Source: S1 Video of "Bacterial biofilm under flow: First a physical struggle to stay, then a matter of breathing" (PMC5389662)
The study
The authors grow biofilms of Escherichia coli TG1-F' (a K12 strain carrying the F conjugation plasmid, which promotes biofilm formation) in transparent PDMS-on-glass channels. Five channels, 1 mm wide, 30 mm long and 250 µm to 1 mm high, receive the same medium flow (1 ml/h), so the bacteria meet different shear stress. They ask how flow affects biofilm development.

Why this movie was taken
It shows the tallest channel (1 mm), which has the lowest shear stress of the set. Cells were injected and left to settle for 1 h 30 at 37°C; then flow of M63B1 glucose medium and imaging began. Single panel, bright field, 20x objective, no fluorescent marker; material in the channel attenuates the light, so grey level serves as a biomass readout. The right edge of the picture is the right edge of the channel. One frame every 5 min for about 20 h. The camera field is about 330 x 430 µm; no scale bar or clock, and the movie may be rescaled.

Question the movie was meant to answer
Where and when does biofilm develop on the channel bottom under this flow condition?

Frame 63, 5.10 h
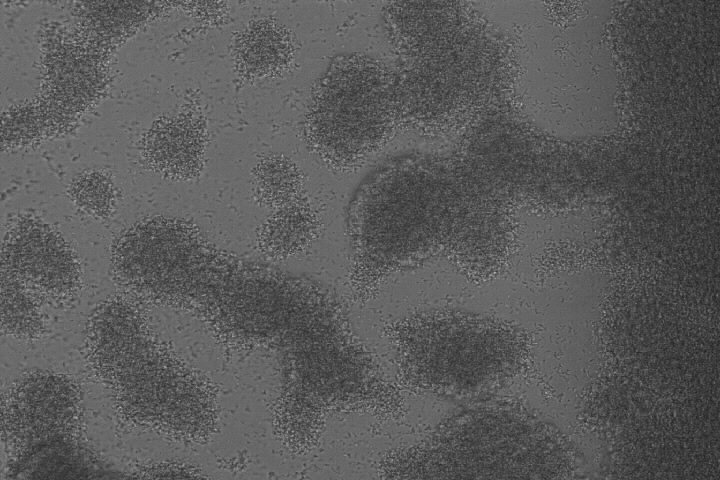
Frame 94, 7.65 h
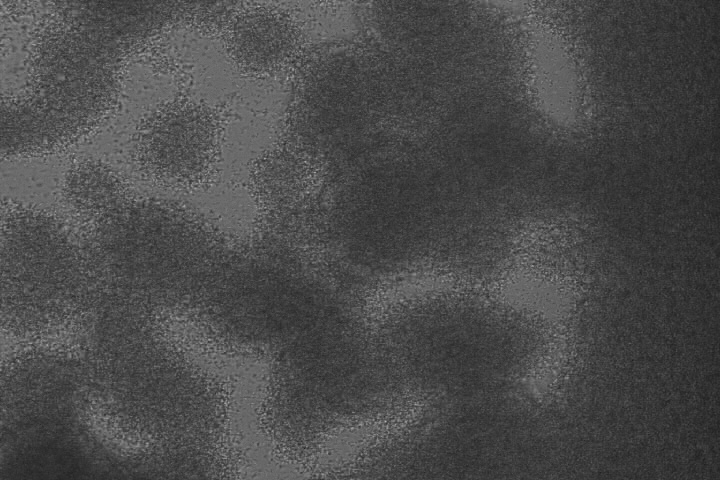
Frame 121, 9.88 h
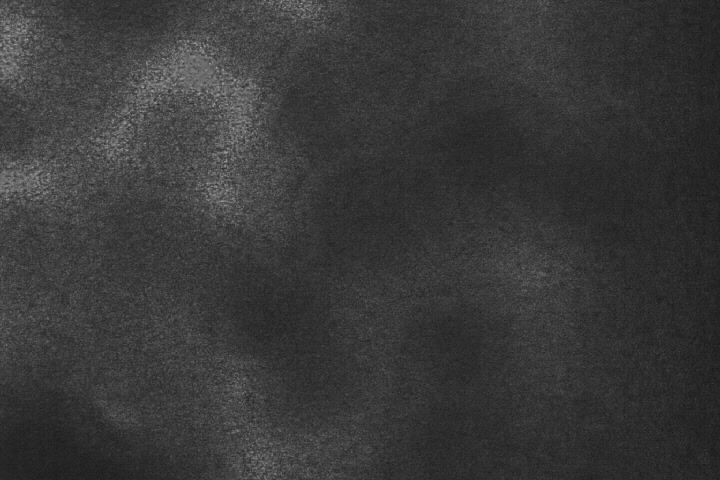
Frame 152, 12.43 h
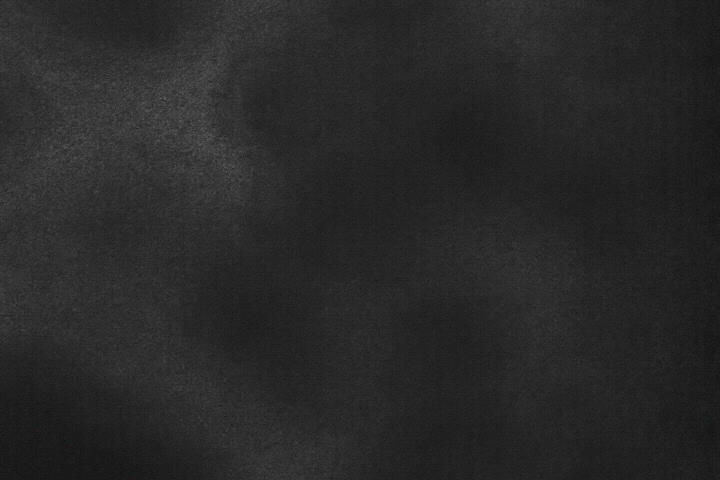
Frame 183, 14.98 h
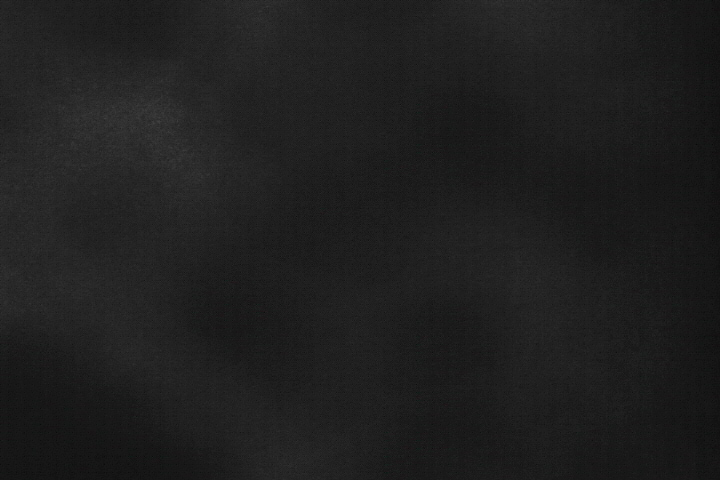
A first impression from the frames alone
Colonies seem to change from compact, sharp-edged growth to loose invasion of the glass. Until about 6.8 h colony rims are compact and the gaps hold few rods. From about 7.4-8.6 h the margins become ragged, and by 9.14-10.21 h the pockets fill with separate cell-sized grains, some ahead of the margin. The gaps therefore may not close only by advancing edges or overhangs: cells may also be released from colonies and settle locally, or the surviving rods may begin to multiply. A change in cohesion as oxygen or nutrients run down is a guess. Light filtered through surrounding biomass can also raise the visible contrast of bottom cells, so part of the change may be optical.

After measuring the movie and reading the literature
Loose cells thicken between merging biofilm colonies
As E. coli colonies close the bare glass between them, the few cells still lying in the gaps become about one and a half times more crowded hours earlier than first reported and are mostly elsewhere five minutes later, while a sudden fraying of the colony edges could be neither shown nor ruled out.

Two tests the original claim needs came out weak. The origin of the gap cells cannot be tested in bright field at 5 min intervals. And whether colony edges loosen remains open. Pooled over S1, the grain edge keeps its width (10.1 to 11.6 px over frames 50-100), and a control shows that scattering grains by 2 px would give 12.7. Yet only one of four quadrants is really flat; the others widen, two of them returning later, and S2 and S3 widen as well. Narrow gaps lack a clean baseline, so this may be crowding of the gap rather than loosening. Widening begins before the stated 7.4 h, which speaks against a dated switch.

I first read the gaps as closing almost entirely by advancing edges. At frames 90-115 at most 0.4% of newly covered area lies more than 12 px ahead, but at several earlier frames it is about 5%, and 4.9% at frame 90 under a looser setting. Pasted test patches were mostly missed, 8 of 24 being found even at 14 px radius. Edges visibly converge, as in the paper's 0.5 mm kymograph, but scattered filling is not excluded.

What stands is a rise in resolved cells on open glass. At a fixed distance band from the edges, grain density in S1 falls to 4.7 per 1000 px2 at 3.2 h and reaches 7.2 at 5.7 h, in 4 of 4 quadrants. It then stays level to frame 90; the steep final values come from very little glass. The main rise thus precedes the reader's window. Brightness and grain depth are flat to frame 100, so light filtering does not make it, though it probably shapes the later view. S2 repeats the rise in 4 of 4 quadrants, S3 weakly in 3 of 4, S4 far from any edge; S5 stays bare.

These cells exchange or move: positions recur after 5 min at 0.09-0.15, close to chance, against 0.82-0.89 for the same frame with noise. Shedding from the biofilm is a plausible source (inference, 0.45). Local multiplication clearly contributes in S4.

The paper shows such grains in passing but does not discuss them. Early release of single cells from young biofilms is published for pseudomonads, and exchange of E. coli on surfaces under flow has been tracked. This is a modest new case; a cohesion change is neither shown nor excluded. Images every few seconds with two-colour founders and confocal edges would decide.

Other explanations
1) Cohesion loss with loose invasion at 7.4-8.6 h. For: margins look ragged; texture edges widen in three S1 quadrants and in S2 and S3. Against: pooled S1 edge flat; widening starts earlier and partly reverses, which a lasting loosening would not; grain rise precedes the window. As a dated switch 0.1; a gradual loosening 0.2, not excluded.
2) Optical effect of surrounding biomass. For: the brightness edge softens from 13.6 to 17-20 px and pocket light falls after frame 110. Against: brightness and grain depth flat while counts rise; S4 rises at almost unchanged light. As cause of the rise 0.1; likely important for the look at 9.1-10.2 h.
3) Local multiplication of surviving rods. For: clusters and chains in S4, next-frame recurrence 0.24-0.27. Against in S1: recurrence near chance. As main source 0.25; division followed by movement is not excluded at 5 min sampling.
4) Narrowing pockets sampling nearer to edges. The fixed distance band limits this up to about frame 90; it may explain much of frames 95-105. As cause of the early rise 0.1.

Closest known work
Nearest: PMC3856045, passages opened. Biofilms under continuous flow release single cells throughout development; earlier work it cites saw planktonic numbers rise as early as 6 h after inoculation. Same: cell release from early biofilm, without waiting for maturity. Differs: pseudomonads, cells counted in effluent; here E. coli on glass between colonies, source unproven. PMC11263347, passages opened: attached E. coli under flow divide, attach and detach, tracked singly over about 6 h. Same: exchange of surface cells. Differs: monolayer, no gaps between maturing colonies. PMC5371073 and PMC9605341 were seen only as search results. What is left as new: the fall and rise of resolved cells on glass between growing F-plasmid E. coli colonies.

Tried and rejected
Withdrawn after checking: that edges stay firm and that gaps close almost entirely by edge advance. Quadrants and other movies widen, and the covering test missed most pasted patches. Also rejected: a single texture threshold, which took shaded colony for glass; 10-degree sector fits, too noisy (brightness width there rose from about 6-16 px at frames 75-90 to 20-29 px at frames 100-115); frame-to-frame correlation, because fixed pattern alone gives 0.28 on S5 glass. Registration drift of 1-3 px per 10 frames was measured, not corrected. Counts after frame 105 are unusable.

